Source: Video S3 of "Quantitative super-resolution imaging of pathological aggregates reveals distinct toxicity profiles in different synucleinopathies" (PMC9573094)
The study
The authors test commercial dyes that fluoresce when bound to aggregates, ProteoStat and Amytracker 630, for single-molecule localization microscopy (SMLM) of α-synuclein, tau and amyloid-β aggregates, and study how aggregate size relates to cell entry and toxicity.

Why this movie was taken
It is part of the comparison of dyes for SMLM. The sample is unlabeled recombinant α-synuclein aggregated in vitro, with no cells, stained with ProteoStat, which binds aggregates reversibly. Single greyscale panel; bright signal is taken to be ProteoStat emission. The described SMLM setup is a TIRF microscope with a 100x objective, recording at 20 Hz, with 2,000 frames per reconstruction, in glucose oxidase/catalase imaging buffer. It is not stated whether the movie shows raw or processed frames. The file has 600 frames; playback speed, real time and scale are not given.

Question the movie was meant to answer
How does ProteoStat fluorescence on an aggregate vary over time and position, and is it usable for SMLM?

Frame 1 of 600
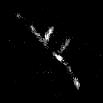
The system is purified α-synuclein that has assembled in vitro, with no cells present. In solution the monomer is disordered. From other work, its central hydrophobic region stacks into cross-β sheets, building fibrils that can extend, break and cluster. ProteoStat is described as a molecular rotor: it is dark while free to twist in buffer and emits when it slips into cavities of aggregated protein (PMC5838538); on fibrils these are probably surface grooves. Because binding is reversible, each site should light up and go dark as dye arrives, leaves or bleaches, while fresh dye replaces it. The experiment asks whether these events are sparse and bright enough to localize one by one, and whether they cover the whole aggregate.

At the start, the aggregate already carries bound dye, and the surroundings are nearly dark, as expected if free ProteoStat emits little. The signal traces an elongated, slightly bent assembly with two side arms, probably several fibrils or bundles lying across or against each other rather than true branching. Occupancy is uneven: one stretch near the base of the lower arm is brightest, other segments are faint, and gaps interrupt the main axis. The gaps could be protein without emitting dye at this instant, breaks between fibrils, or weak signal lost to thresholding or processing. One frame cannot separate these.

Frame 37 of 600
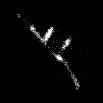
The fibrils stay put while the population of emitting ProteoStat on them turns over. Neither the axis nor the two side arms grow, bend or move, yet brightness shifts along them. The outer part of the lower arm, faint at first, now emits strongly, and the upper arm is brighter, while the far lower end of the axis has dimmed. Gains and losses at different sites fit local dye arrival, departure and bleaching better than a change in illumination or focus, which should affect neighbouring sites together.

Emission now traces the lower axis almost continuously, so its earlier gaps were probably protein without emitting dye rather than breaks. The gap between the two arm bases carries only intermittent specks, so a thin or poorly binding stretch remains possible there.

The stretch near the lower arm's base stays bright throughout. It probably holds many sites, perhaps in overlapping fibrils, so that some dye is always bound; such crowding would make single molecules harder to separate.

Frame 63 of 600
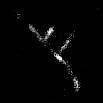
ProteoStat keeps exchanging on a fibril scaffold that holds its place. The far lower end of the axis, which had dimmed by the last note, emits strongly again, so its sites were not lost. Fresh dye has probably bound there, although recovery of dye already bound from a dark state would look the same. Meanwhile the upper arm has weakened, mostly near its base, and the outer part of the lower arm has lost its broad bright patch. These changes rise and fall unevenly, as expected if each stretch samples a small, fluctuating number of emitters.

Faint emission now extends the lower arm outward. This more likely reveals sparsely occupied fibril than growth, since the signal there is intermittent. The stretch near that arm's base remains bright, still consistent with dense binding. The gap between the arm bases looks nearly empty in any one frame, yet over the interval its specks add up to a faint, unbroken line along the axis, well above the background beside it. That favours continuous fibril with few emitting dyes over a real break. Tiny rings and bars may be processing artefacts, not fibril substructure.

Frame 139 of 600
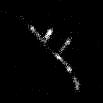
The fibrils continue to exchange emitting ProteoStat without moving. A segment midway down the lower axis, only speckled before, now holds a bright cluster that appears late in the interval, while the far lower end has faded from a strong spot to diffuse emission. Neighbouring segments changing in opposite directions again point to local binding and loss. The lower arm's outer tip lit up partway through, almost in one step and as a round spot, stayed on for about 14 frames while dimming unevenly, and went dark. This is transient occupancy of existing fibril by one or a few dyes, not growth.

Weak specks recur in line with the axis across the gap between the arm bases, again as expected for a thin or poorly binding stretch. Similar specks keep returning beyond the upper end, with one short flash, probably marking a sparsely bound continuation.

All main segments still emit, but the bright stretch by the lower arm's base has slipped to about three quarters of its starting emission while most other segments hold theirs. Refilling there may be starting to lag behind bleaching or dye loss.

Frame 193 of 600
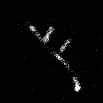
ProteoStat loses ground on its densest stretch and changes abruptly elsewhere, while the fibrils stay fixed. By the lower arm's base, emission falls by about a quarter within some 20 frames early in the interval and does not return to its former level. Emission on the upper arm rises over the same frames, so a general loss of light or focus is unlikely; probably several long-lived dyes unbound, bleached or went dark and were not fully replaced. The cluster midway down the lower axis kept emitting, faded unevenly, then dropped to faint speckle within a few frames. A slow fade with a sharp end suggests a few long-lived emitters, the last ones lost together or singly.

The far lower end stayed moderate and patchy, then flared at the very end into the brightest spot on the aggregate. Because this end has now brightened, faded and brightened again, its sites are evidently reusable. The flare is round, as one very bright dye or several close together would be. The lower arm's tip also flashes for about three frames. The upper arm emits throughout, but its strongest signal has shifted from the outer part toward the base, probably through changing occupancy rather than dye sliding, since the peak moved unevenly.

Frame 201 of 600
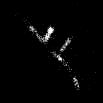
The bright emitter or emitters at the far lower end shut off abruptly, while ProteoStat elsewhere on that stretch keeps emitting. The flare stays compact for a short time, then disappears in essentially one step, leaving the moderate, patchy signal seen before it. Several independently bound dyes would more likely have faded in stages, so this favours one unusually bright molecule, or very few, over the crowded cluster I also considered. Unbinding, bleaching or a dark state could each have ended it, and frame averaging could hide separate losses.

The upper arm's outer part regains strong emission, rising, dipping and ending in a bright spot at its tip, so its earlier weakening was not permanent loss of sites. With the lower end falling as this tip rises, emission again changes locally on a fixed scaffold. The stretch by the lower arm's base stays occupied throughout, as expected for dense binding, but holds near two thirds of its starting emission rather than recovering. The axis just beyond it thins to specks.

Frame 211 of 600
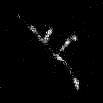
Short-lived ProteoStat emission ends at one arm tip and begins at another, again without movement of the fibrils. The bright spot at the upper arm's tip is lost almost at once, as expected if one or a few emitters unbound, bleached or went dark. Moderate emission then persists along that arm, with its peak near the base for a while before spreading outward, so many of its sites remain occupied or refill.

The lower arm's outer tip, nearly dark for most of the interval, lights up abruptly at the end. This tip has lit and dimmed before, so fresh dye has probably bound existing fibril; growth would not produce so sudden a patch. The patch lies slightly off the arm's line, suggesting a bend or a second short fibril.

The axis beyond the lower arm's base now shows a thin, nearly continuous trail to the far lower end, supporting sparsely bound fibril there rather than a break.

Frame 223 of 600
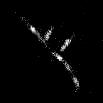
ProteoStat emission on the upper arm flares and then declines in stages, while the fibrils stay fixed. A compact, very bright spot appears midway along that arm just after the lower arm's tip patch goes out. The spot gives way to strong emission spread along the arm, which later drops to a moderate level. Unlike the earlier one-step loss at the far lower end, this suggests several dyes, with one especially bright emitter lost first and others unbinding, bleaching or going dark later.

As the upper arm weakens, dye near the axis's upper end becomes the brighter source, probably through independent binding there rather than transfer between fibrils.

The lower arm's tip patch was brief, confirming transient occupancy. The faint streak now there runs nearly along the arm, so the bend or second fibril I suggested is less certain. Thin trails recur across the gap between the arm bases, further supporting a sparsely binding fibril there.

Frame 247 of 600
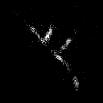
ProteoStat enters a steadier phase, with many sites exchanging at once and no single emitter dominating the fixed fibrils. The upper arm brightens again soon after its staged decline and stays well lit, so that decline was a temporary fall in occupancy, not lasting loss of sites. The segment midway down the lower axis, where a long-lived cluster had emitted earlier, lights again for about 20 frames at roughly half the former strength and then fades. Repeated use of one place suggests a favourable binding site there. The axis's upper end drifts downward, dimming, partly recovering, then thinning to specks, as expected for independent binding.

Dye now repeatedly bridges the upper arm's base and the axis, closing the angle between them. The lower arm's base is joined more briefly, by scattered specks. The arms therefore probably touch or cross the axis, although blur between neighbouring emitters could also close such small gaps, and contact would not prove branching.

Between the arm bases, a thin trail appears once and vanishes, and the axis above the far lower end also goes dark by the end. Both are probably sparsely bound stretches, which a short recording would show as false breaks.

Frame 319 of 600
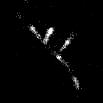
ProteoStat keeps sampling the whole fixed scaffold, with strong segments staying occupied and sparse ones refilling intermittently. The upper arm emits throughout, then brightens along most of its length before emission concentrates toward its outer part. This broad, gradual gain suggests several dyes bound together, unlike the compact flares earlier, and single-molecule fitting would blur them.

The dark stretch above the far lower end soon regains specks, briefly forms a nearly continuous trail, then breaks up again. That recovery supports sparsely bound fibril there. A thin trail also crosses the gap between the arm bases early on but does not persist. The upper arm's base stays joined to the axis through most of the interval, strengthening the case for contact or crossing.

Beyond the axis's upper end, specks and a short streak recur, probably from a sparsely bound continuation, though stray dye or processing noise remains possible. Just past the movie's midpoint, dye still reports every main segment, but exchange has not fully kept pace with loss: total emission is about a sixth lower than at the start, and the stretch by the lower arm's base is down by more than a third.

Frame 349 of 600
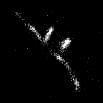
ProteoStat binding flares on the lower arm while sparser dye traces more of the fixed fibrils. The lower arm stays narrow and moderately bright for most of the interval, then abruptly becomes a broad, intense patch at the end. Fibril thickening would hardly be so sudden. Several dyes probably bound close together, or a very bright emitter appeared, and overlapping emission or processing widened the signal beyond the fibril.

Beyond the axis's upper end, specks recur and finally line up as a faint trail nearly joining the axis. Their repeated alignment strengthens the case for a sparsely bound continuation over stray dye. The stretch above the far lower end likewise forms a trail early, breaks up and re-forms, so its sites still refill.

Dye twice connects the lower arm's base to the axis, making contact or crossing likelier there too. The gap between arm bases remains mostly dark, keeping it the poorest-binding stretch.

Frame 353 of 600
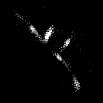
The lower arm's flare ends quickly, leaving a slimmer streak of ProteoStat on a fibril that has not thickened. The broad patch lasts only briefly. Its outer part falls mostly in one step to moderate emission, while the arm's inner part dims over about three frames to less than it usually carried before the flare. Because the flare was drawn out along the fibril, more than one dye was probably emitting, and the inner loss suggests that dye already bound there went too. Unbinding, bleaching or dark states could each explain this; light damage around a very bright emitter is only a guess.

The upper arm dips during the flare, then regains strong emission and ends brightest toward its base. Fresh binding there probably explains this, though brightness rescaling once the flare ended could exaggerate the rise. A short band of emission now bridges its base to the axis, again consistent with contact.

Faint dye still lines up beyond the axis's upper end, supporting the sparsely bound continuation. The gap between the arm bases stays mostly dark, and the stretch above the far lower end breaks up again.

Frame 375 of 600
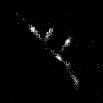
ProteoStat stays scarce on the inner half of the lower arm after the flare, at about half its former level through the whole interval, while the fixed fibrils keep exchanging dye elsewhere. The arm's outer part remains bright, so the arm itself is intact; its inner sites are probably empty, holding bleached dye, or slow to refill.

Emission on the upper arm falls late. Strong emission first persists, with its peak moving from near the base toward the outer part, then drops fairly quickly to a thinner, patchy streak. The axis's upper end brightens over the same frames, so a global loss of excitation is unlikely. Several dyes probably unbound, bleached or went dark within a short time, and earlier recoveries suggest that the sites remain.

Dye also extends the lower arm's emission to its outer tip for some ten frames, at the place that lit twice before, and is then lost, again showing transient occupancy rather than growth and shrinkage.

The stretch above the far lower end alternates between trails and gaps, so its sparse sites still refill. Faint specks again line the gap between the arm bases, compatible with a poorly binding fibril. The outermost lower end dims modestly but remains occupied.

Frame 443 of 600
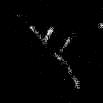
ProteoStat quickly reoccupies the upper arm, while the outer lower arm gains and then loses a long-lived patch, all on the same fixed fibrils. The upper arm flares along its inner half early on, confirming that its sites outlasted the recent drop. It then subsides unevenly and ends brightest toward its outer part. The lower arm's outer patch brightens at the start, holds for about 50 frames, then shrinks over some ten frames to a slim streak. This gradual loss suggests several dyes leaving, bleaching or going dark in turn. The arm's inner half stays weak throughout.

The stretch by the lower arm's base steps down again near the end, to about half its emission at the start of the recording. Even its presumably dense sites are not being fully refilled. Other segments fall less, so this is not simply fading illumination. Sparse fibril above the far lower end empties, then refills into a trail.

A bright spot appears away from the aggregate in the last frame of the interval, probably dye stuck to the glass or a small separate aggregate. Such events could add false localizations, although one brief appearance contributes far less than sites that keep refilling.

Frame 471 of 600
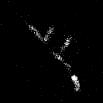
A burst of ProteoStat emission appears abruptly at the inner part of the far lower end, on fibrils that still hold their place. That end had thinned to specks early on and then partly refilled, so its sites were still available. The compact flare, which arises within one frame, resembles the one-step emitter seen there before: probably one unusually bright molecule or a few close together, which its eventual loss may help separate.

Midway down the lower axis, a bright cluster forms for about ten frames at the place used twice before, then gives way to a thin, speckled trail, consistent with a few emitters revisiting a favourable site. The axis's upper end also flares for about four frames. The lower arm partly regains a compact outer patch, so its decline in the last note was temporary, but its inner half and the stretch by its base stay at their reduced levels. The upper arm peaks and then weakens before the far-end flare, so brightness rescaling alone cannot explain its fall.

The spot away from the aggregate lasts a single frame and does not visibly return, favouring transiently stuck dye over a separate aggregate with many refilling sites.

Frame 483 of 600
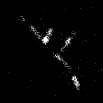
Intense ProteoStat emission moves between three sites on the fixed fibrils, probably through independent binding at each. A compact flare on the lower arm is brief, returning almost at once to a slim streak. Late in the interval, the upper arm's base brightens abruptly where it meets the axis and stays bright to the end. Crossing fibrils there may offer extra binding sites, but one very bright emitter would look similar, and so broad a spot could hide a small gap.

The burst at the inner part of the far lower end did not end in one step: it dims, brightens again at the same place, then breaks into patchier emission. This weakens my comparison with the earlier one-step emitter and favours several exchanging dyes, or one that blinks.

Sparse fibril above that end briefly forms a nearly continuous trail, then thins. Beyond the axis's upper end, specks return more strongly, again compatible with a sparsely bound continuation.

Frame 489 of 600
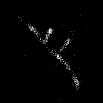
The long-lived emission at the upper arm's base shuts off, exposing dimmer ProteoStat on the fixed fibrils beneath. The base stays intense for most of the interval, varying slightly in shape, then falls to faint signal in essentially one step while the arm's tip remains bright. This sudden end favours one or a few very bright emitters that unbound, bleached or went dark. It weakens my idea that extra sites at a crossing sustained the flare, since several independently bound dyes would more likely fade in stages.

Other segments do not clearly brighten as the flare ends, so strong frame-by-frame rescaling seems unlikely here. Weak dye and a few specks still link the arm's base toward the axis, compatible with contact.

As the flare ends, specks reach farther into the gap between the arm bases, again favouring a poorly binding fibril. The far lower end dims, partly recovers and becomes diffuse, while the sparse stretch above it refills into a thin trail.

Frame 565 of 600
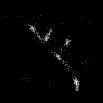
ProteoStat emission surges along the upper arm and is soon lost, while the fibrils hold their place. The surge starts in the arm's outer half, winks nearly off for one frame, returns, and reaches the base before the whole arm falls to faint emission within about two frames; a moderate, patchy streak follows. Its elongated shape, where a single molecule should give a rounder spot, and its shift along the arm suggest at least two dyes or groups of dyes. The shared wink fits blinking of a very bright one.

Dye joins this arm's base to the axis through most of the interval, including after the flare, so light spilling from the flare alone cannot explain the link. Contact or crossing is further supported.

On the lower arm, emission concentrates in an outer patch while the inner part thins to specks, leaving an apparent break that earlier occupancy argues against. The far lower end flashes briefly more than once, refills and ends bright. Beyond the axis's upper end, the aligned specks strengthen, then largely fade, as expected for sparse binding. Every main segment still binds fresh dye, but total emission is now over a quarter below its start, so refilling only partly offsets bleaching and other loss.

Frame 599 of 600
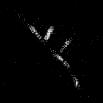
ProteoStat is still reaching every main segment as the recording ends, on fibrils that have not visibly moved or grown, but it no longer fills them as at the start. The lower arm's outer patch fades to a slim streak. Its inner part regains only weak specks, reaching almost to the axis: enough to show the fibril continues there, yet about a third of its early emission. The axis's upper end brightens strongly for roughly 15 frames and then falls, and the outermost lower end flares briefly, so sites there still take up dye. The upper arm's tip flashes, the arm settles to a moderate level, and it brightens along most of its length only in the final moments, too briefly to count as recovery.

Specks beyond the axis's upper end realign repeatedly, so a sparsely bound fibril remains their likeliest source, and the sparse stretch above the far lower end carries a weak, broken trail.

Total emission is about 30% lower than at the start. The loss is uneven: the stretch by the lower arm's base has halved while the outer lower arm's level over the last tenth of the movie is near its initial one. Refilling suits ProteoStat to mapping whole aggregates by SMLM over many frames, but bleaching, trapped dark dye or lost sites still cost coverage.

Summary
Purified α-synuclein, assembled in vitro, forms a scaffold of probable fibrils: a bent main axis with two side arms. ProteoStat is described as a rotor that emits when held in cavities of aggregated protein (PMC5838538). Reversible binding, bleaching and dark states make each site flicker, while dye from solution refills it. Real time is unknown, so times are frame numbers.

The scaffold neither moved nor visibly grew. Two kinds of signal overlie it: many-site emission along the fibrils, and discrete events that switch on or off within a frame or a few frames, such as the lower arm's tip (101–114), the segment midway down the lower axis (about 132–184, revisited near 224–244 and 446–456), the far lower end (191–194) and the upper arm's base (481–488). Beneath these, total emission fell by about 30%. The stretch by the lower arm's base halved, partly in steps near 140–155 and 430–440, and the lower arm's inner half fell after the flare at 348–350 and stayed low. The far lower end, outer lower arm and axis's upper end changed little overall.

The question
The movie answers partly. ProteoStat emission fluctuates locally: after slow trends are removed, segments are almost uncorrelated, so light or focus changes are not the main cause. Averaged frames reveal continuous fibril across gaps that look like breaks in single frames.

This supports usability for SMLM, with limits. Refilling is incomplete: all segments still emit at 599, but loss outpaced exchange in the dense stretch and inner lower arm. The paper's movie of Alexa647-labelled aggregates (Video S2) fades more, to about a third over its file, though illumination may differ and Alexa647 can enter dark states. Dense stretches rarely went dark, and elongated flares (348–350, 535–542) probably contain overlapping emitters. Bright pixels saturate and faint ones are cut to black, so losses are approximate; without scale or frame timing there are no photon counts, binding times or precision.

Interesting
1. Loss is uneven. The stretch that began brightest lost half its emission while neighbours held theirs. Long-lived dye may bleach in place and block sites, light may damage them, or an initial tightly bound population may not be replaced. The pattern is clear, the cause is not. Varying laser power, a dark pause, or adding fresh dye would separate these.

2. Several compact flares were round and ended within a frame (194–195, 488–489), and some places lit repeatedly: the lower arm's tip at 101–114, 142–144 and about 356–366, and the mid-axis segment three times. These may be single dyes held unusually rigidly at favourable sites, or small dye clusters. I am moderately confident that few emitters were involved, but not that there was one. Raw intensity steps, photon antibunching and varied dye concentration would test this.

3. Both arms lie on the same side of the axis, within about 15° of parallel, and even the averaged movie shows no continuation across it. Simple crossing would often extend to both sides, so end contact or growth from the fibril's side is possible. α-Synuclein fibrils can catalyse nucleation of new ones (PMC13142928), but flow alignment or chance could also explain this. My confidence is low. Surveying many aggregates and following growth live with labelled monomer would test it.

